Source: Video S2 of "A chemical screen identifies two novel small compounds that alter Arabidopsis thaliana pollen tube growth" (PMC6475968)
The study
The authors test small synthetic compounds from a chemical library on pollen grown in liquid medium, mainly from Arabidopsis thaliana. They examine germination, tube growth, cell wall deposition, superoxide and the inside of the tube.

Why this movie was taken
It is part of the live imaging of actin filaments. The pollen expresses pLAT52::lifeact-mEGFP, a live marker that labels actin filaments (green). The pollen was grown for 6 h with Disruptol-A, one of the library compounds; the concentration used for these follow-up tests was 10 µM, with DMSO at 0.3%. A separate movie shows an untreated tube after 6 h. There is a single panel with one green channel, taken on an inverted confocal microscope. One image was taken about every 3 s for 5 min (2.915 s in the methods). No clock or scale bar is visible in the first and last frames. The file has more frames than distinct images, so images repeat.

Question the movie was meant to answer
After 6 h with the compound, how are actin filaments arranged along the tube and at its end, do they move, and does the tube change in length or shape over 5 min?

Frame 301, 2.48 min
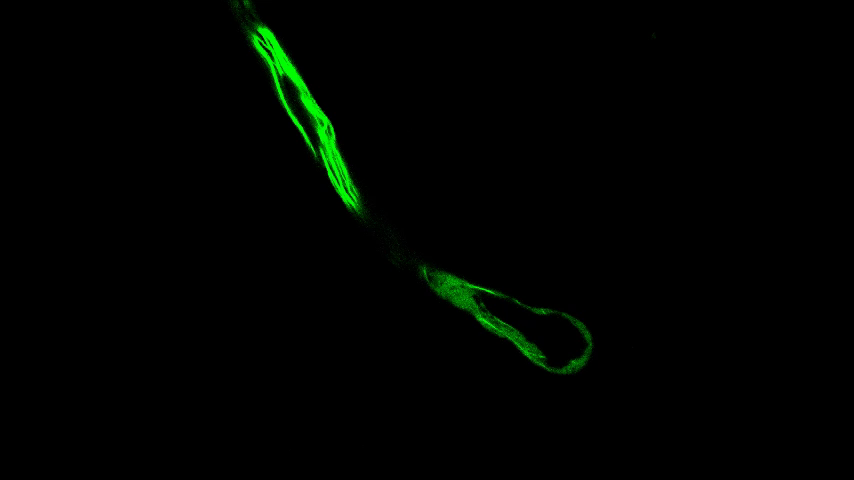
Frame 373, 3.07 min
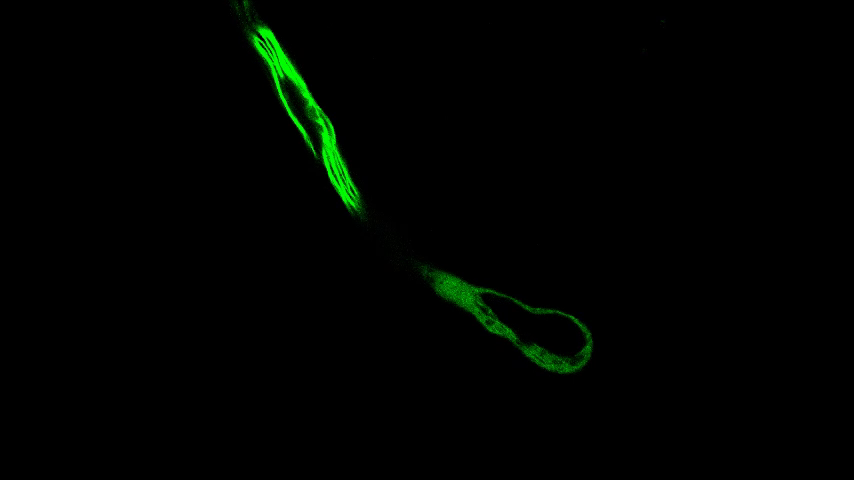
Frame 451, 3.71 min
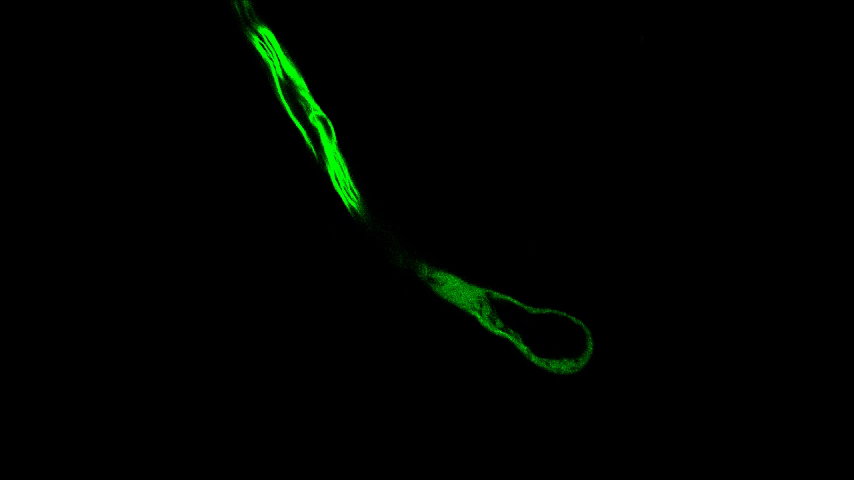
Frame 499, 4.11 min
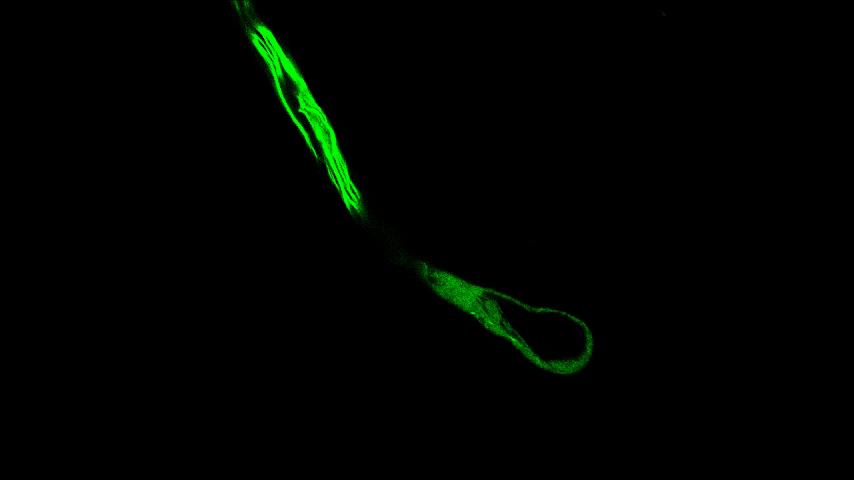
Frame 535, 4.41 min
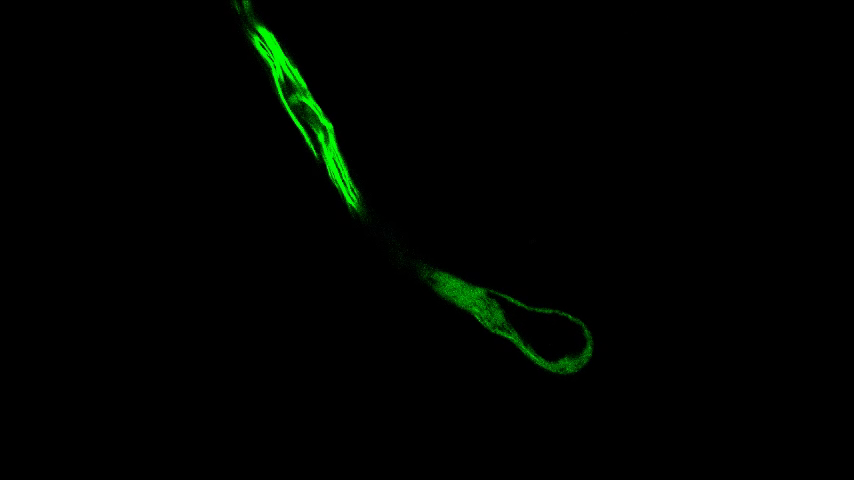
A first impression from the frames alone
One shank site repeatedly buckles its actin into bows, loops, hooks and a hairpin after the bundles merge. Seen: up to about 2.3 min the bundles here are fairly smooth. From about 2.4 to 2.6 min the same short stretch shows a small gap and a bowed strand. It then shows a loop (3.00 min), a lens-shaped gap (3.28 to 3.42 min), a bright spot and hook (3.56 to 3.71 min), a loose hooked end (3.99 to 4.41 min) and more folds up to 4.85 min. Bundles tipward of the bend and the strand on the opposite flank stay nearly straight. Known: myosin sliding can buckle actin bundles in plant cells. Inference: merging may have put bundles of opposite polarity side by side, or pinned one end, so compressive sliding is released at one weak point. The tube's bend or an unlabelled organelle could also fix the site. The late onset and single location make this more than general motility.

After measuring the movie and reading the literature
Actin cables fold repeatedly in one tube stretch
In one drug-treated pollen tube, actin cables along a short stretch of the tube repeatedly bow, loop and hook; some of the folds, but fewer than half, drift back towards the pollen grain, and what bends them is untested.

What would decide the mechanism cannot be done here: no motor inhibition, polarity, z-stack or organelle marker, and only one Disruptol-A tube. Two measurements also went against the first reader and against my own first draft. Fold tracking found that only 4 of 10 late events drift towards the grain (5 stay, 1 moves tipward), and 5 of 15 events begin before 2.3 min.

The shapes themselves are real. In this tube, actin along the outer flank grainward of the bend forms a bow, an S-loop, a lens, a knot and hook, an advancing end, a hook across the lumen and a hairpin, each lasting several 3 s images. They are confined: 14 of 15 tracked events lie within rows 90-150, and bends inserted in the neighbouring stretches were detected, so the neighbours are not blind spots. Late events are larger and more frequent (5 in 48 images, 10 in 51), and images with more than 3% misoriented ridge pixels go from 1 of 48 to 21 of 51. That is an increase, not an onset. The split was chosen after looking, 2 of 99 circular shifts are as large, and at a looser angle the flanks also rise late.

The last three images are out of order and belong beside the start, so nothing recovers. The bundles merge near 1.3-1.5 min and larger folds follow about a minute later. This order occurs once, so the merge as cause is untested, as is a fixed weak point.

I lean, at about 45%, to actomyosin motion folding slack or free-ended bundle parts. Soft cytoplasm moves grainward through the zone before the merge, and kymograph streaks run grainward on most, not all, lanes; some lanes read tipward. Reported polarity makes opposed sliding possible, and myosin XI is stated to buckle plant filaments. Organelles pushing or wrapping the bundle remain a strong rival: a dim body accompanies 2 of 7 shapes, though another lens looks empty. Tilting through one section is less likely but not excluded.

One untreated and one Disruptol-B tube show kinks and crossing strands but no comparable series at the sampled images. Drug specificity cannot be judged.

The nearest opened paper is the source itself: moving cables after growth stops, and shank rings with hooked strands in Fig. 6 stills. Figure S2 adds only 75 s stills. Curved bundles and rings under high Lifeact and wavy fim5 bundles are also known. What remains new is a time course of recurring folds in one stretch of one tube.

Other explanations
1) Organelles or vacuole strands passing or lodged there wrap or push bundles, with no bundle-on-bundle sliding (about 30%). For: dim bodies at img 61-62 and 86-90 (2 of the 7 shapes by eye). Against: the lens at img 67-75 looks empty; no organelle marker.
2) Bundles tilting or turning through one optical section (about 20%). For: single plane; the dark gap shows the tube leaves focus; free-looking ends may leave the plane; 5 of 10 late events do not travel. Against: hooks turn back within the plane and keep contour for several images. Needs a z-stack, not available.
3) Video artefact (under 5%). Duplicates and 3 misplaced images do not make coherent hooks; clipping hides detail.
Modifier, not exclusive: Lifeact level or drug effect. High Lifeact-YFP gives curved bundles and rings in tobacco tubes (PMC5540898). One tube cannot separate these.

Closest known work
Nearest opened: PMC6475968 (source; passages, Fig. 6, S2): shank rings and moving cables under Disruptol-A, same marker and cell. Left as new: a time course of bows, loops and hooks recurring in one stretch, in one tube.
PMC5540898 (opened by keyword): high Lifeact-YFP or YFP-mTn in tobacco tubes gives massive bundling, more curved fibres and small shank rings. Same shapes; no folding sequence in the passages read.
PMC6556835 (opened by keyword): wavy shank bundles in fim5 Arabidopsis tubes, Lifeact-EGFP time-lapse. Same cell and marker, genetic cause; its movies not seen, so recurring loops there are not excluded.
PMC6321563 (review, opened by keyword): bundle polarity; cites undulating shank bundles (Jasik 2016, not opened).
PMC13280191 (opened by keyword): states myosin XI buckles plant filaments, citing Cai 2014 (not opened); epidermal cortex.
PMC3953408 (opened by keyword): circular bundles in root hairs as mitochondrial turning tracks; persistent, subapical.
PMC6615854 (search abstract only): modelled bundles change form with polarity, motors and cross-linkers.

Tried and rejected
- My earlier claim that many folds drift grainward: event tracking gave 4 of 10 late events, so it was narrowed.
- My earlier statement that the early-late contrast was the best of 99 shifts was wrong: 2 of 99 shifts are as large.
- First orientation map: wrong axis below row 175; tipward values discarded, redone.
- Cross-movie orientation measure: not comparable.
- Smooth bundles at 4.90-5.00 min as recovery: misplaced images.
- Kymograph lags 4-5, and offset 0 late beyond lag 1: noisy, not used.
- Ten searches found no paper on recurrent folding in one stretch of a pollen tube shank; titles and abstracts of open papers only.

